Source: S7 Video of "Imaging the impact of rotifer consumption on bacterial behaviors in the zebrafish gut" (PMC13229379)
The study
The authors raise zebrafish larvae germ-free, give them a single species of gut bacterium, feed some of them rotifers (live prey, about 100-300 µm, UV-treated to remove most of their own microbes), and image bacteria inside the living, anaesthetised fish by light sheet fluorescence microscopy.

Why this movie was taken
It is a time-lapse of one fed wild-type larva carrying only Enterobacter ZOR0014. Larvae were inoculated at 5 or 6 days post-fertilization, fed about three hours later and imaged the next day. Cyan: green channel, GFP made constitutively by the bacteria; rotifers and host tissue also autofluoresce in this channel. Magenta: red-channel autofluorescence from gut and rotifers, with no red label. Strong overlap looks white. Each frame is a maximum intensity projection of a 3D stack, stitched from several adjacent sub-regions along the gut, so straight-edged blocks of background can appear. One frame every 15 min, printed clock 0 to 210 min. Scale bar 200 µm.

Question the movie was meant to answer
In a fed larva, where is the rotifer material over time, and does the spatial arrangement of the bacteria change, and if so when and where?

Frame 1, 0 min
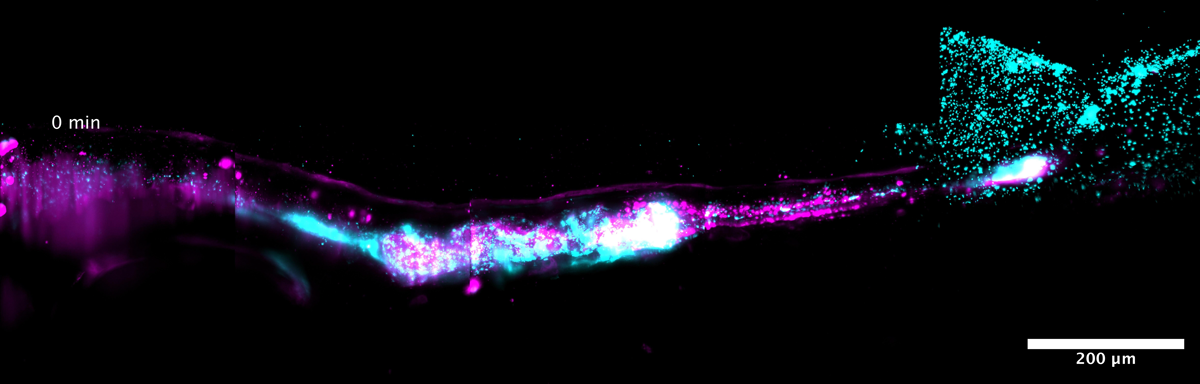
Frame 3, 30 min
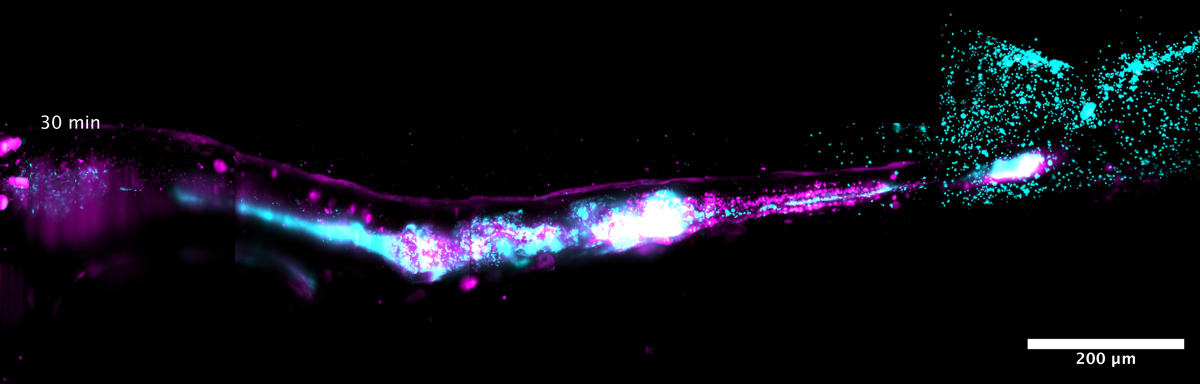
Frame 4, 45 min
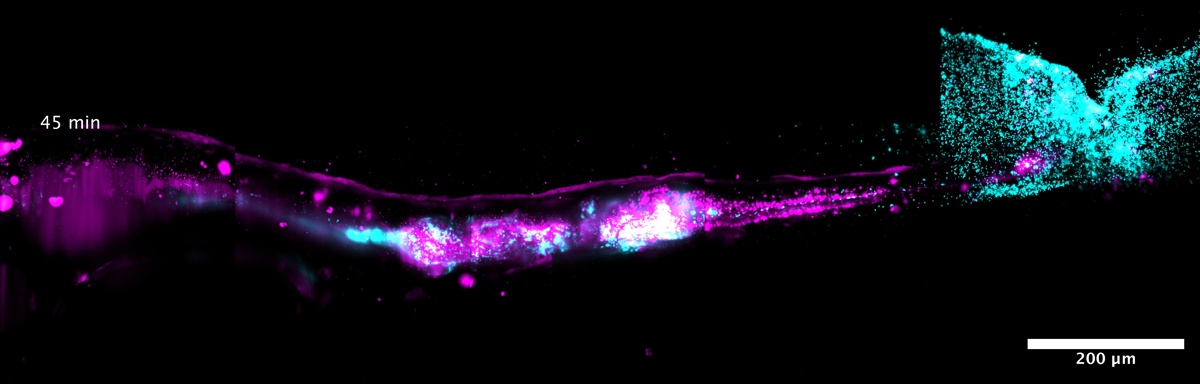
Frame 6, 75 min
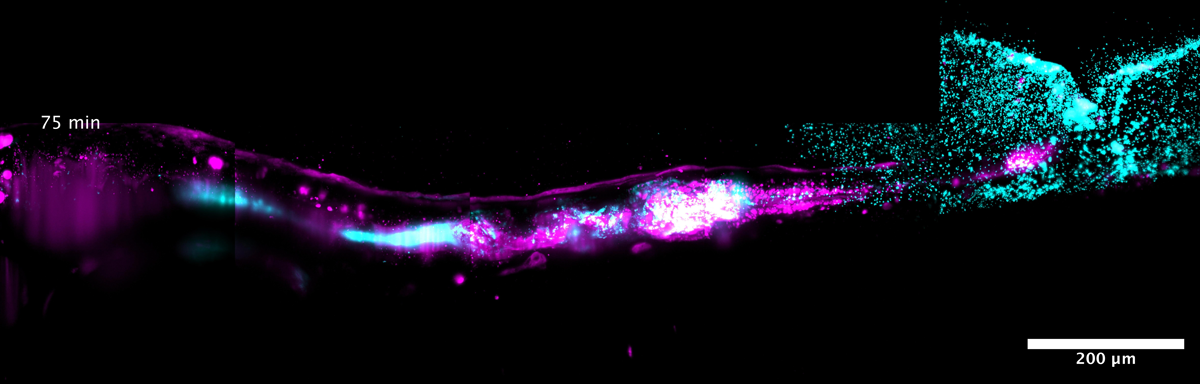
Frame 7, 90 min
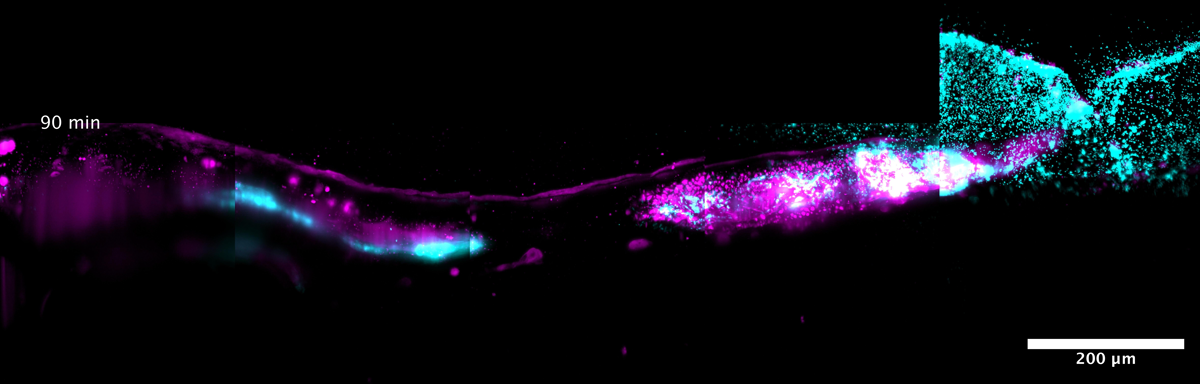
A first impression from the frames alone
Dispersed specks vanish from the bulb before a compact green-channel stretch forms at its outlet. Seen: dozens of GFP-channel specks occupy the bulb to 30 min, few remain at 45 min, and a compact stretch about 100 µm long is bright at the outlet by 60 min. The main meal barely shifts meanwhile. Inference: dispersed cells may be gathered into a cohesive cord within 15-30 min, by flow, mucus entrapment or clumping, which is faster than growth would allow. This would be a rapid switch from dispersed to aggregated organisation without bulk food transport. A general green dimming of about half at 45 min contributes, but the specks fall further than that, and their transfer is not seen.

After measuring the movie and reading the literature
Foregut bacteria clear before the meal moves
In the one fed fish larva filmed, most of the scattered bacteria in the front of the gut disappeared from view between two pictures 15 minutes apart, before the main meal was seen to move, but the dense strand that brightened nearby was partly there already and is not shown to be made from them.

This rests on one larva and one event, with no second time-lapse of a fed Enterobacter fish to repeat it. The tests that would settle the mechanism, tracking cells through the 30-60 min window in raw stacks at known exposure, cannot be run on this file.

The larva starts with many bright green specks in its anterior bulb, a food-filled midgut, and a smooth green cord in between. Speck counts are 73-85 up to 30 min, then 22 at 45 min, with summed signal down about tenfold. Dimming the 30 min frame to 0.4 leaves 67 specks. Blurring could imitate the loss, but small red specks in the same window persist (47 to 73) while green ones fall from 69 to 7, and the surviving green specks stay sharp. The loss is real; that the lost specks are bacteria is inferred, since uninoculated fed fish also carry some specks.

The proposed gathering into a new cord is not supported. The cord is there at 0 min, and a compact patch already lies at the outlet at 30 min beside a full bulb. At 45 min the bulb is nearly empty and the outlet still dim. Between 45 and 60 min the outlet gains 193 units and the bulb loses 5.

The light budget does not decide the source. Food suggests green fell to 0.4, but food holds labelled bacteria; static tissue near the bulb suggests only 0.83-0.92. With no correction the adjacent cord loses 304 units against an outlet gain of 167, and the bulb loses 74-102, so specks could supply up to 44-61%. With strong dimming the specks' share drops to 10%, but the cord falls short too, 117 against 515. A cord displaced and compacted by gut movement is my preferred reading, at about even odds. Backward motion, contraction and the fate of the specks are unseen.

The paper says aggregates re-form after rotifer transit. Figure 2I omits 15-45 min, so the clearance is not shown, but it shows the cord at 0 h and the outlet patch at 1 h, before transit. Peristalsis was not studied. Supplementary figures S1 and S2 do not show this time course. Related zebrafish work already reports clusters joining during mixing, packing by contractions and aggregates shuttling in and out of view.

What is left is small: in this fish, bulb clearance and a dense cord precede the meal's departure, so the published order is incomplete. Fast imaging of bulb and outlet in several fed fish would test whether that is general.

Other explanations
A. First reader: specks gathered into the cord by flow, mucus or clumping. For: order of large changes, and up to 44-61% of the outlet gain if there was no dimming. Against: patch and cord precede the loss; outlet still dim at 45 min when specks are gone; share falls to 10-31% with dimming. Main source 15%; minor contributor 40%.
B. Specks swept past the outlet into the food, or out by the mouth. For: at 30 min they lie toward the anterior (mean green 16.5 at x 25-60, 2.8 at x 100-150). Against: exit never seen. About 45% as their fate; compatible with the best reading.
C. Dimming, display or focus artefact. For: food green 0.4, tiles scaled differently; extreme dimming matches the summed speck signal. Against: counts, red specks and speck size, static tissue dims little. Sole cause 8%.
D. Growth in place. Against: outlet 40 to 233 in 15 min versus about 0.6-0.8 per hour for a gut Aeromonas. 2%, though transient dimming at 45 min exaggerates the rise.
E. Specks are rotifer debris. For: the bacteria-free S3 fish has 39-121 faint specks (threshold 6) and 0-11 bright ones (threshold 40); Fig S1 shows bright debris in both channels. Against: S7 has 53 and 58 bright green specks at 0 and 30 min, and red specks stay when green vanish. 7%. S3 has its own scaling and a rotifer in the window, so it is not a clean control.

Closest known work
PMC13229379 (source, opened): same movie and the dispersed-to-aggregated change, placed after transit; bulb clearance and the earlier cord are not described.
Nearest outside it, PMC8514234 (opened, passages): same strain among those analysed; clusters join during intestinal mixing, single cells escape, clusters are expelled. No feeding and no bulb-emptying sequence in what I read.
PMC7112236 (opened, passages): Vibrio motility and chemotaxis mutants, cells and small aggregates appear packed by contractions into midgut masses, mucus suspected. Other species, not a fed-gut study.
PMC4961409 (opened, passages): Aeromonas aggregates enter and leave the field with contractions; tenfold drops within an hour. Other species, midgut.
PMC13248669 (search result only): motility shapes EHEC colonisation in larvae.
Left as new: one instance of bulb clearance of dispersed Enterobacter, with a dense cord present, before the meal leaves.

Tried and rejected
Dimming and blur simulations as full explanations, rejected on counts, red specks and speck size. Fixed 0.4 gain correction: my first report relied on it; static tissue disagrees, so no single correction is kept and my claim that specks are clearly a minority is weakened. Left-edge objects as reference: they move and fade. Mass balance: inconclusive, the preferred source fails at strong dimming. S3 as speck-free control: not clean. S6: no bulb in view.

